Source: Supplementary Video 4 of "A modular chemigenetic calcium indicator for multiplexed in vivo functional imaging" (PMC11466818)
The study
The authors build WHaloCaMP, a calcium indicator made of a protein sensor plus a bound synthetic dye, and test it in cultured cells, brain slices, flies, mice and zebrafish larvae, including alongside indicators of other colours.

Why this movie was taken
To record two cell types at once under a drug. A living 5 dpf zebrafish larva, paralysed with α-bungarotoxin, is imaged in a single light-sheet plane of the hindbrain after 4-aminopyridine (4-AP, a potassium channel blocker) was added to the chamber. Left, grayscale: WHaloCaMP1a with the far-red dye JF669, in neurons (elavl3 promoter). Right, grayscale: the red calcium indicator jRGECO1b, in radial astrocytes (gfap promoter). Both get brighter when calcium rises; raw fluorescence is shown. Small inset, lower right: overlay, neurons magenta, astrocytes yellow. Imaged at 4 Hz; three series of 6.2 min each are joined end to end. Clock in min:s, 00:00 to 18:41. No scale bar in the frames shown.

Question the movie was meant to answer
What do the calcium signals in neurons and in radial astrocytes do over time in the presence of 4-AP, and where?

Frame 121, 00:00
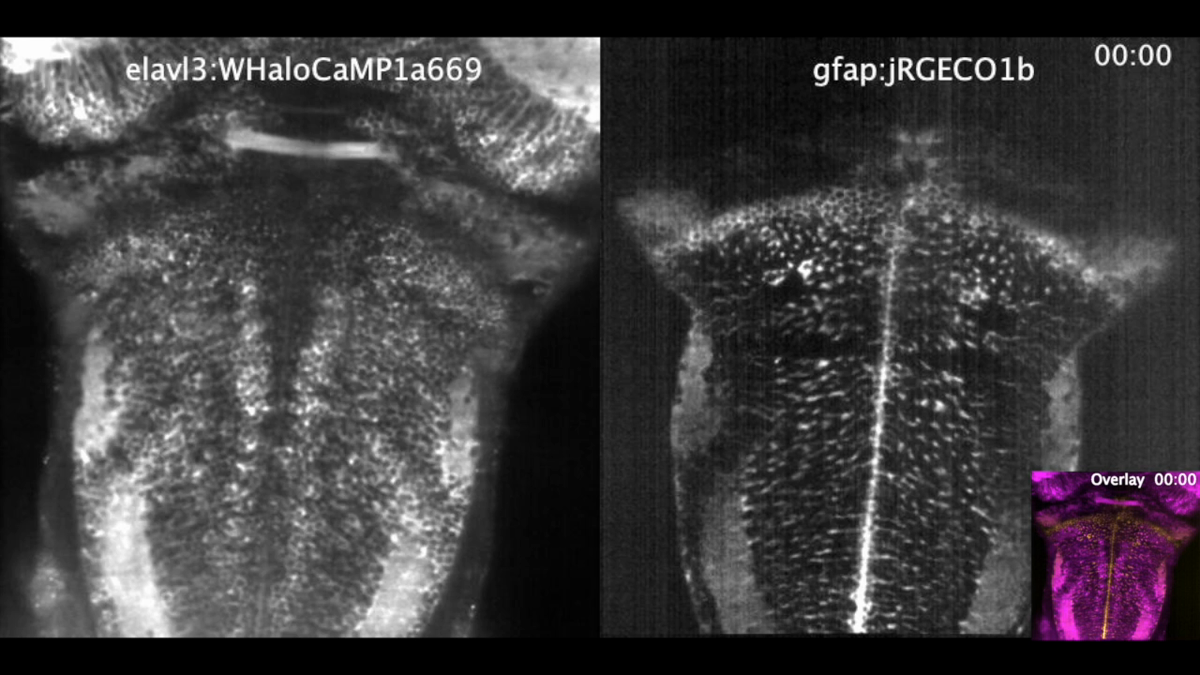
The hindbrain's neurons and radial astrocytes are being recorded together, with no sign yet of a tissue-wide calcium surge in either. Neuronal cell bodies pack both sides of the midline as rings around dark nuclei, while axons and dendrites form the smoother lateral neuropil. A bright commissural tract crosses the midline at the front, probably near the cerebellum. Radial astrocytes line the midline as a continuous bright seam and send thin processes outward between the neurons; many appear as short streaks or dots where the plane cuts them. Their fine endings probably fill the diffuse lateral patches, where synapses concentrate.

Neurons normally admit calcium when they spike, and voltage-gated potassium channels end each spike. By blocking many of these channels, 4-AP should prolong depolarisation, increase transmitter release and favour synchronous firing. Radial astrocytes do not spike as neurons do; in other larval zebrafish work, noradrenaline raises their calcium, and glutamate, ATP or extracellular potassium could also contribute. The experiment therefore asks whether neuronal overactivity recruits astrocytes, where and how fast. α-Bungarotoxin blocks muscle receptors, preventing swimming.

A few astrocyte profiles near the front are brighter, but one raw frame cannot separate high calcium from strong expression. Because 4-AP is already present, this is also not a drug-free baseline.

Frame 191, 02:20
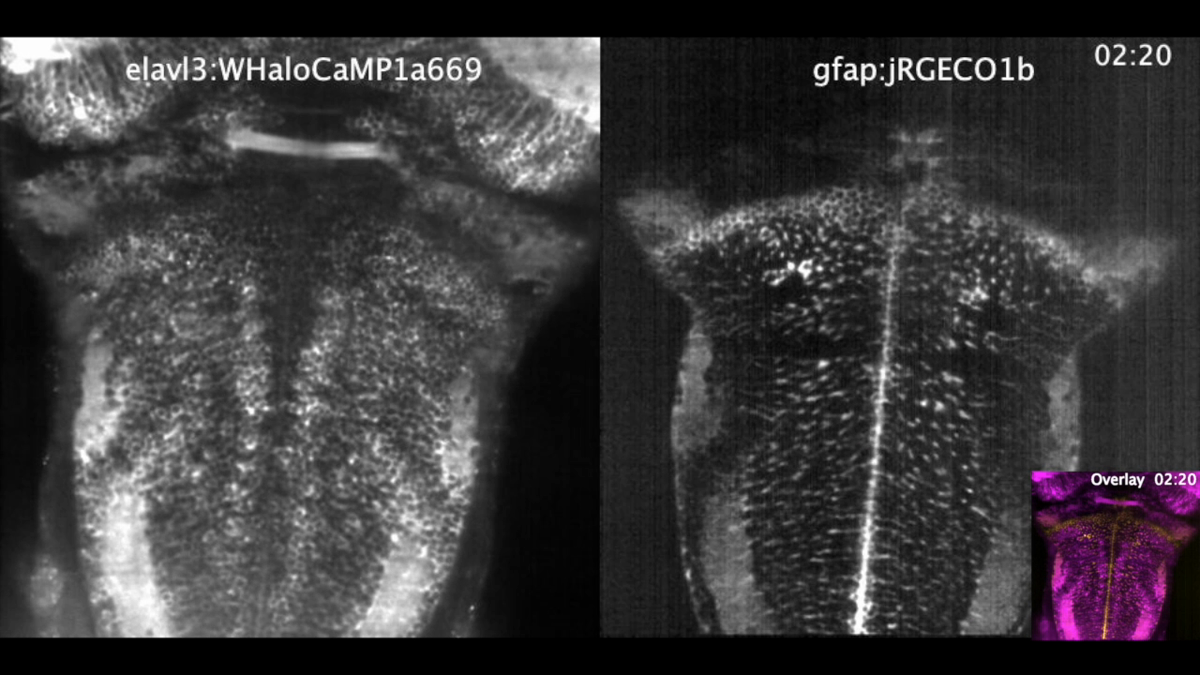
Neither cell population has entered a tissue-wide calcium surge by 02:20, but one small group of neurons is already firing together. Two columns of neurons flank the midline. The cells of one column brighten as a unit at 00:44 and again at 01:20, by about 3–4% each time, and fade within 10–20 s while the opposite column stays quiet. Such one-sided bursts resemble the anterior rhombencephalic turning region, paired hindbrain clusters that bias left and right swims (PMC4841782); that identity is my guess. Other neurons keep their pattern and dim slightly, probably by bleaching.

Radial astrocytes keep nearly the same signal in the midline seam, outgoing processes and front lateral neuropil, so these bursts do not recruit them visibly. The bright astrocyte profiles near the front persist, which favours strong indicator expression over a passing calcium event, although sustained high calcium remains possible.

Having 4-AP in the chamber is therefore not enough for an immediate, lasting rise in either cell type. The drug probably still has to reach an effective concentration in the brain, or inhibition and remaining potassium conductances keep the circuits from synchronising. Without a wider discharge, astrocytes may receive too little transmitter or potassium to respond; this is inference.

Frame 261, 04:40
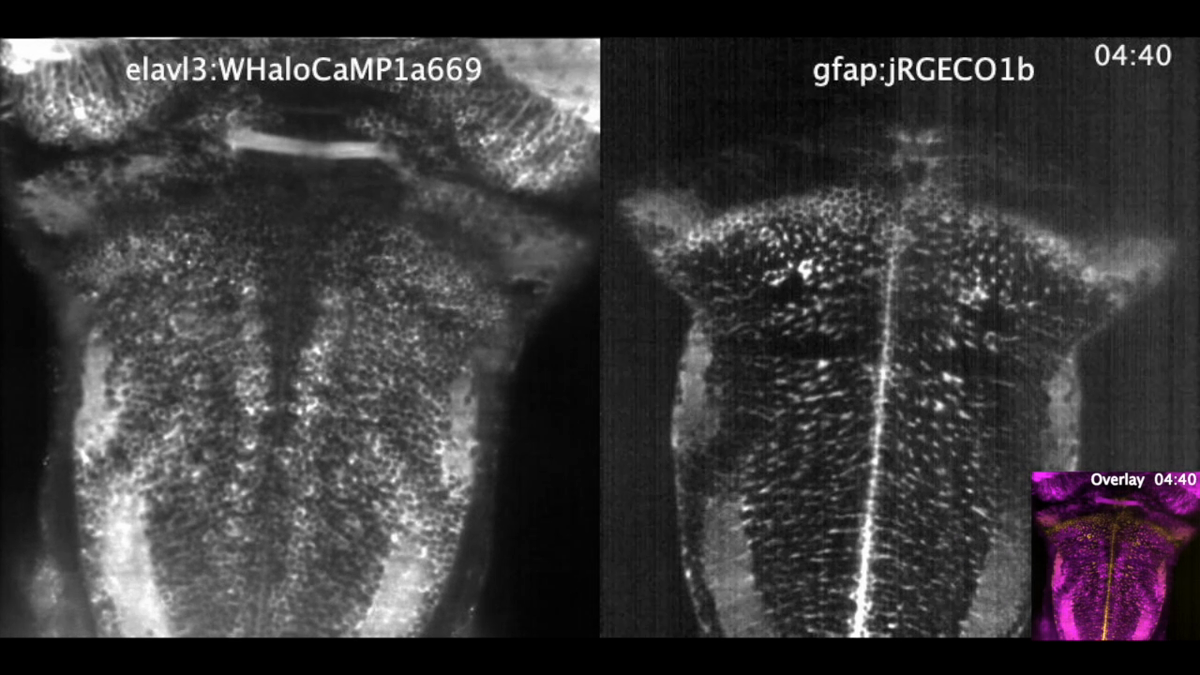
Hindbrain neurons become more active at about 02:32, and radial astrocytes follow with a modest, lasting calcium rise. One paramedian column brightens by about 6%, together with lateral neuropil on both sides. Within about 16 s jRGECO1b climbs by about 20% in the astrocytes' front lateral neuropil patch, and by about 10% in the outgoing processes. One front lateral corner rises further to a small peak near 03:28. A plateau remains at 04:40, with no strong response.

The two neuronal columns then take turns. The first falls quiet as the opposite one switches on at 03:16–03:20, gaining about 16% in its brightest cells; the first returns at 03:52 and the opposite one again at 04:04. In the turning region, GABA neurons crossing the midline are thought to let the two sides suppress each other (PMC4841782). If these are the same cells, crossed inhibition still works under 4-AP, which may be why activity stays local and astrocytes respond weakly.

A neuronal dimming near the tail at 02:30 extends beyond the brain and is probably optical, so the exact size of the 02:32 change is uncertain. WHaloCaMP1a has also lost about 6% since the start, probably by bleaching, which could hide slow neuronal rises.

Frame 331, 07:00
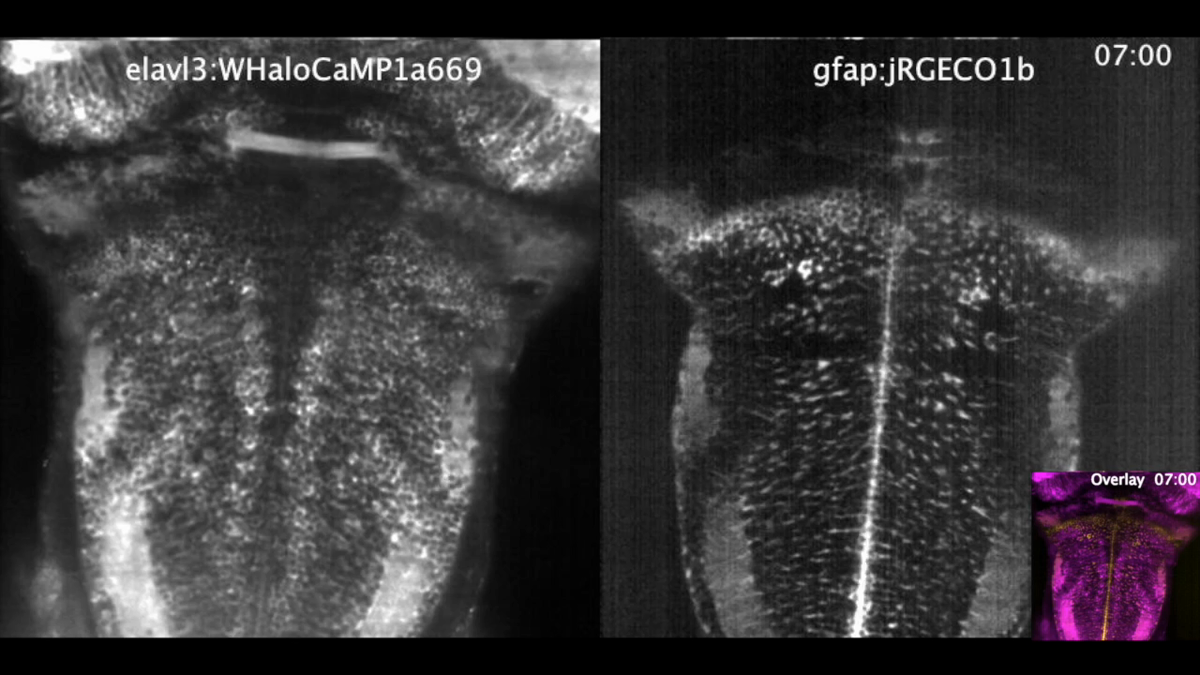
Hindbrain neurons keep alternating between the two sides until just after 06:12, then fall quiet, and the astrocytes' modest calcium plateau fades with them. The first paramedian column is active at 05:04 and 05:36–05:56, the opposite one at 05:16–05:30 and again near 06:04. jRGECO1b stays slightly raised in the astrocytes' lateral neuropil and outgoing processes through this period. Between about 06:16 and 06:50 it drifts back to its starting level, while WHaloCaMP1a in the lateral neuropil also declines. By 07:00 neither column is bursting and astrocytes are near rest.

The parallel decline suggests that the plateau was fed by the neuronal activity, most directly where astrocyte endings meet synapses. It never became a strong response, so alternating activity in a small set of neurons is probably too weak or too local a trigger.

The join between the first two series falls between 06:12 and 06:16, where the tissue shifts very slightly and the front commissure brightens by about 1–2%, as expected if the indicator recovered during an unrecorded pause. 4-AP exposure may thus be longer than the clock shows. The astrocyte decline continues for many seconds after the join, so it is not just a splice.

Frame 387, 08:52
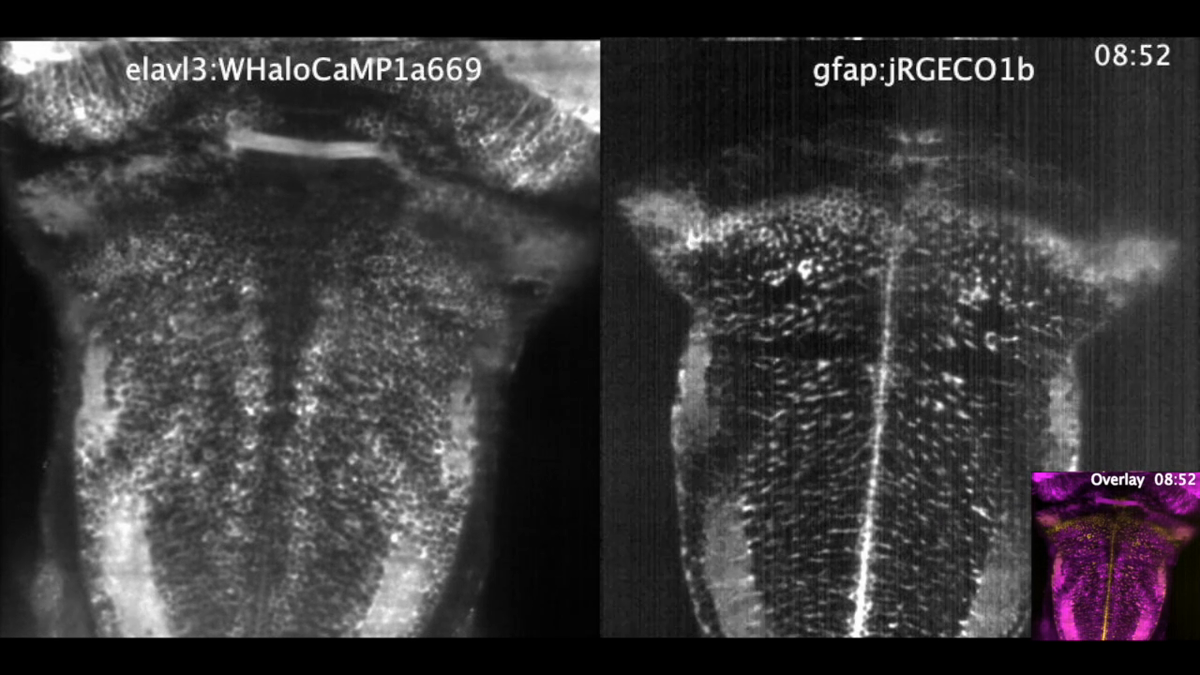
Radial astrocytes have begun a widespread calcium rise, and a short burst of neuronal activity comes just before it. At 07:36 one paramedian column brightens by about 7%, with the front lateral neuropil of neurons on both sides; jRGECO1b then rises by about 15% in the astrocytes' lateral neuropil, but the outgoing processes barely change. At 08:32 neurons burst again. Astrocytes answer with a brief rise in one front lateral corner, about 15% at 08:36, that falls back by 08:44. A third neuronal burst starts at 08:48, and by 08:52 astrocyte calcium jumps in the lateral neuropil, at the front and toward the rear, and in the same front lateral corner; outgoing processes are only starting to rise.

Both neuronal columns now rise in the same bursts, one more strongly, rather than taking turns. This fits weakening of the balance between the sides, as expected if 4-AP boosts excitation.

The order, neurons, then astrocyte endings among synapses, then outgoing processes, suggests that transmitter or potassium released by neurons starts the glial response. Repeated bursts seem to succeed where a single one failed, perhaps by adding up. Neuronal changes are small and local; no hindbrain-wide surge is seen. Noradrenaline released at the same time remains possible.

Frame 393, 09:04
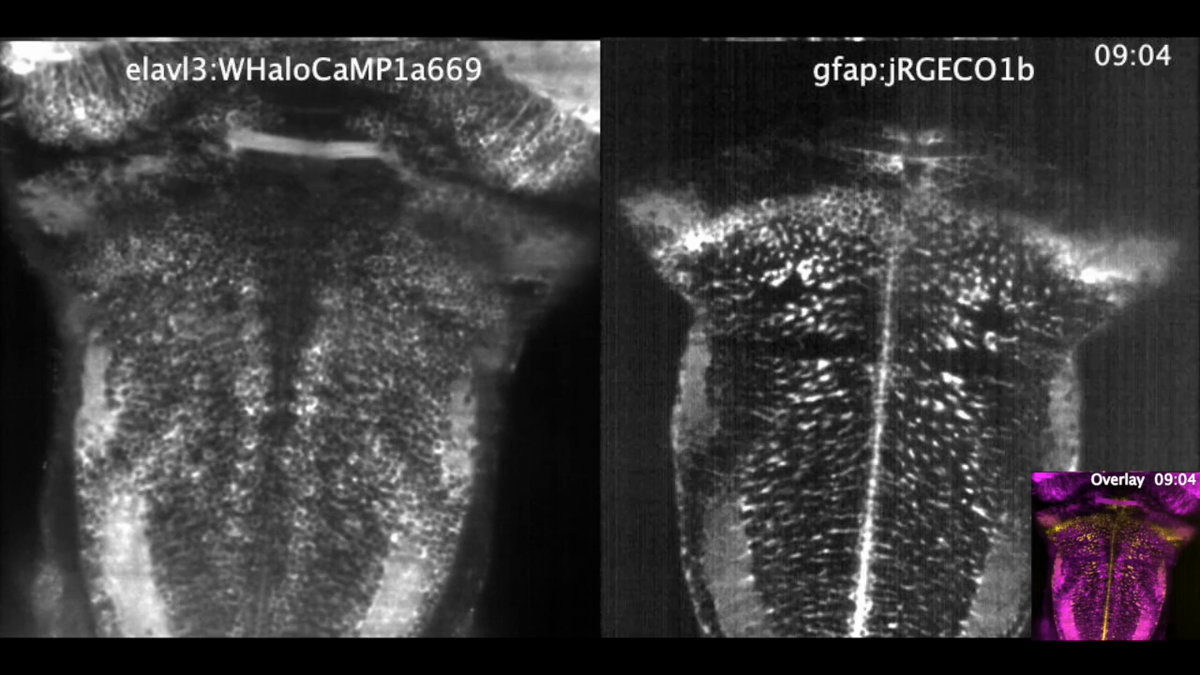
Radial astrocytes are still gaining calcium, and the rise moves from their lateral endings into their outgoing processes. jRGECO1b in the lateral neuropil, at the front and toward the rear, peaks by about 08:56, over 20% above rest, and is already easing at 09:04. The outgoing processes on both sides climb most steeply at 08:56–09:00, to about 1.5 times their resting signal. One front lateral corner is high at 08:52; the other catches up by 09:00. Fine processes crossing the front midline rise through 09:04, while the medial front edge and the midline seam are only beginning to rise.

Neurons stay active as this builds. WHaloCaMP1a in their front lateral neuropil and in a paramedian column climbs in small steps to about 09:00, some 4–6% above the level before the 08:48 burst, then turns down.

Processes on both sides rise nearly together, which fits a broadly released signal such as noradrenaline, or rising potassium, better than one cell-to-cell wave. Noradrenaline acts on astrocytes through α1-adrenergic receptors in larval zebrafish (PMC12265949), but this movie does not report it. The slow build-up suggests receptor-driven release from internal stores, though calcium entry could contribute.

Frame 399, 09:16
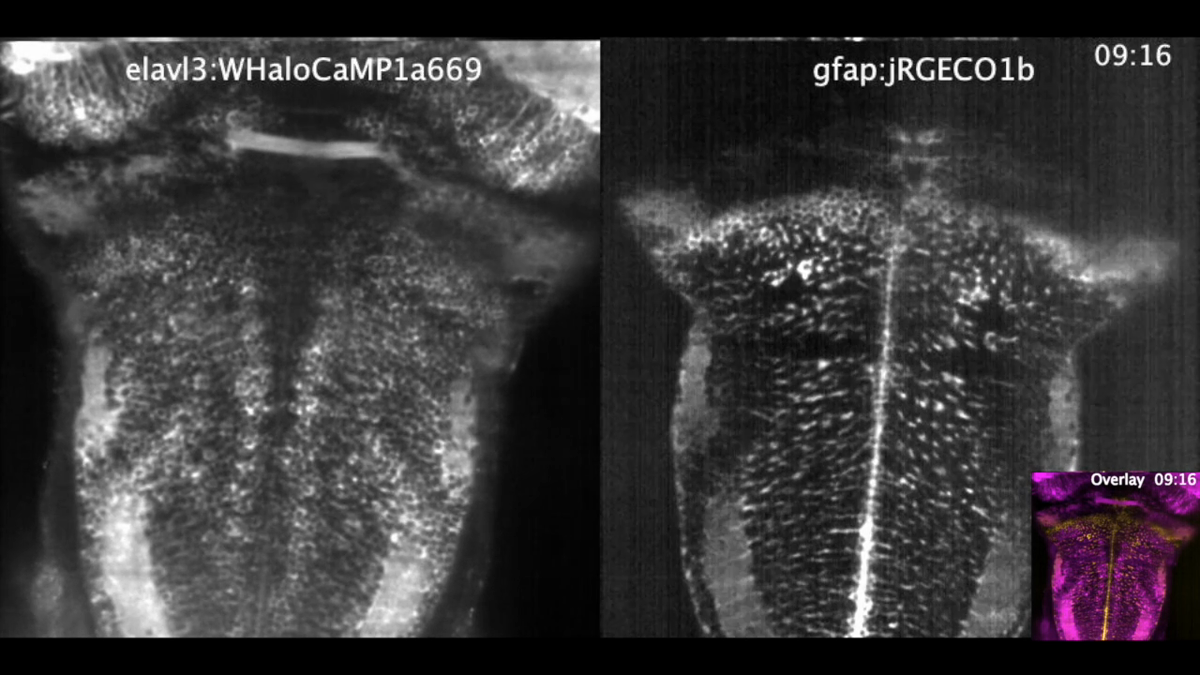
Radial astrocytes begin to clear calcium from their outer processes while the rise reaches the midline, where their cell bodies lie. jRGECO1b in the front lateral corners holds to 09:08 and then falls quickly, and the outgoing processes lose most of their gain by 09:16. The fine processes crossing the front midline have lost half of theirs by 09:12. Meanwhile the honeycomb along the medial front edge peaks at 09:08–09:12, and the midline seam at about 09:12, roughly 20% above rest at its front end and 15% further back. Both are still well above rest at 09:16.

The response therefore travels, in time, from lateral endings to processes to midline over about 16 s. Calcium may spread inward along each cell, or stores near the cell bodies may release later. Opposite changes in one plane argue against an optical cause.

Neurons have already returned to their earlier level: WHaloCaMP1a in the front lateral neuropil falls through 09:04–09:12. Astrocyte calcium thus outlasts the neuronal burst, as expected if a brief pulse of transmitter or potassium starts a slower store-based signal that pumps then remove. The bright front profiles outlast the fall, again fitting strong expression.

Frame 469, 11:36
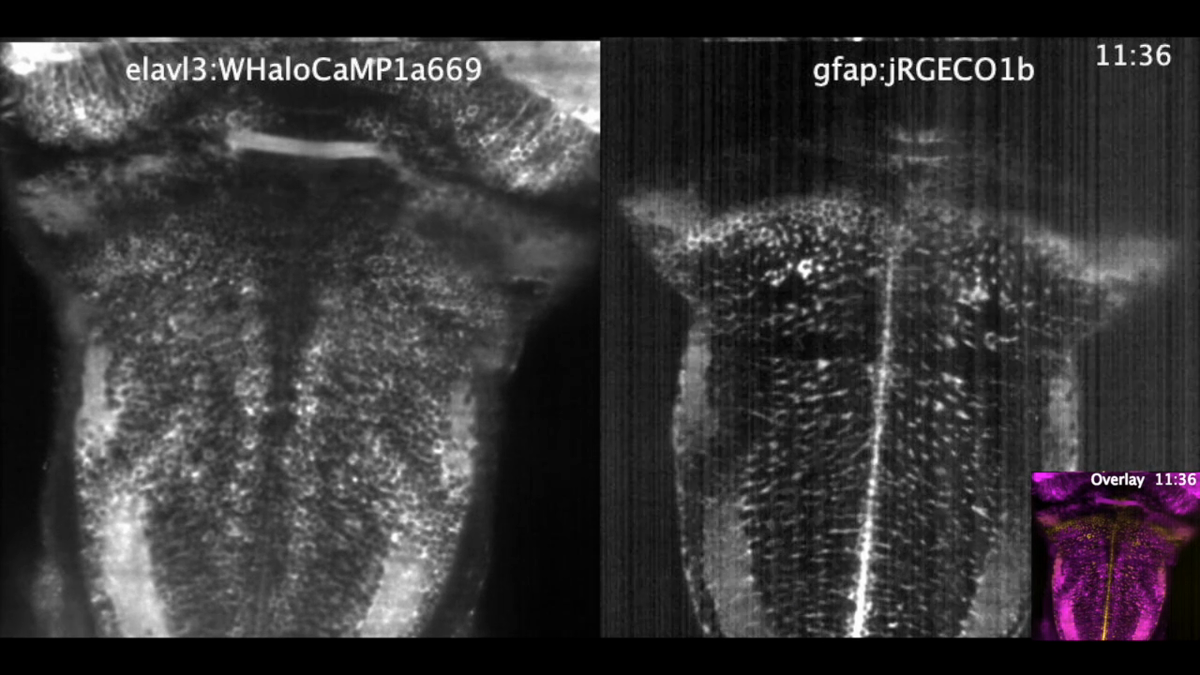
Radial astrocytes recover by about 09:32 and then produce a second, more local response that peaks at 10:36–10:44. jRGECO1b in one front lateral corner jumps by about half between 10:32 and 10:40, as high as in the first response. The opposite corner rises only about 20%, and the outgoing processes gain about half as much as at 09:04. The lateral neuropil rises by 15–25%, whereas the medial front edge and midline seam hardly join. All of it clears by about 11:00.

Neurons burst first: at 10:32 one paramedian column brightens strongly and the other weakly, together with the neurons' front lateral neuropil, and the burst fades by 10:48. Smaller neuronal bursts at 09:36 and 11:20, stronger in the opposite column, are followed only by weak astrocyte rises in the lateral neuropil and front corner. Either column can therefore lead, and the size of the glial response varies from burst to burst.

This supports graded recruitment. Endings near synapses answer almost every burst; processes and cell bodies join only after stronger or repeated ones. Astrocytes return to rest between bursts, so continued 4-AP exposure does not by itself hold their calcium high.

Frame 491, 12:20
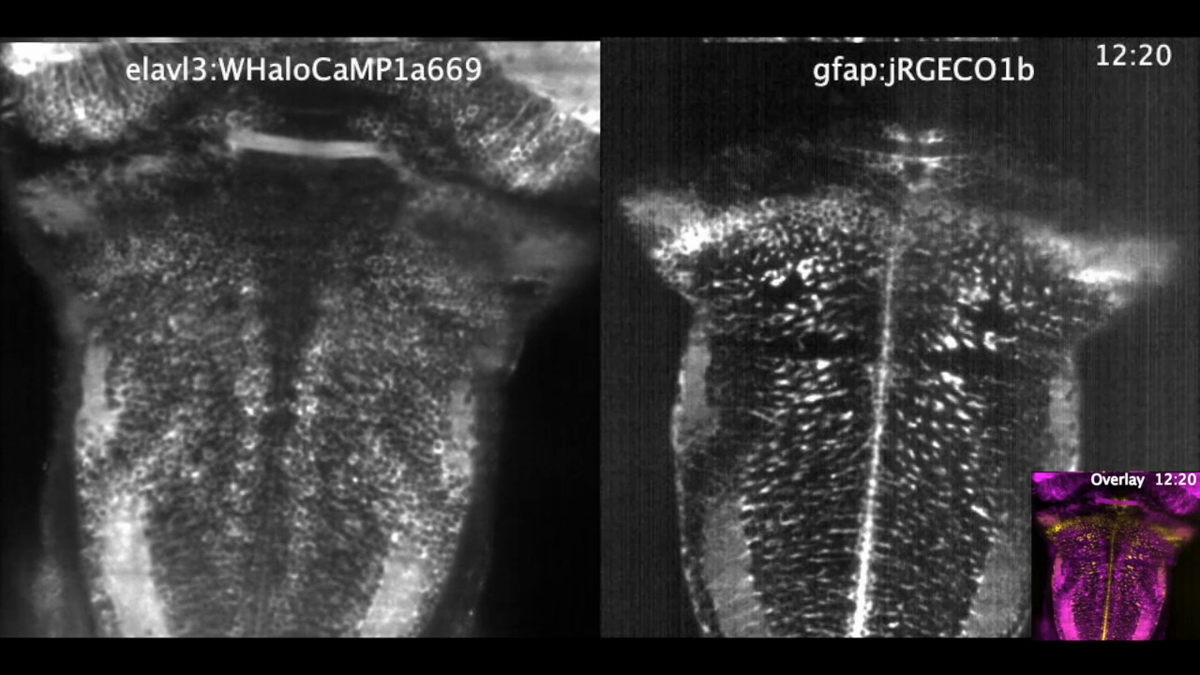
Radial astrocytes have launched another widespread calcium rise after a partial one. Neurons burst at 11:40–11:44; jRGECO1b then rises to 11:48 in one front lateral corner and the lateral neuropil, and to 11:52 in the outgoing processes, at about half the size of the strong response. This falls back by 12:04. Neurons burst again at 12:08–12:12, in one paramedian column strongly, the other weakly, and in their front lateral neuropil. Astrocyte lateral neuropil starts up at 12:12, one front corner is strongly bright by 12:16, and by 12:20 the processes on both sides, both corners and the fine processes crossing the front midline are all high. The midline seam has barely begun to rise.

The order repeats that at 08:48–09:04: neurons, then astrocyte endings, then processes. The same territories probably share a trigger released by these neurons, or a high sensitivity to it. A partial response less than a minute earlier did not prevent this one, so any refractory period is short.

The neuronal change remains a few per cent and local to the columns and neuropil. It is enough to time the glial response, but cannot by itself show that it causes it.

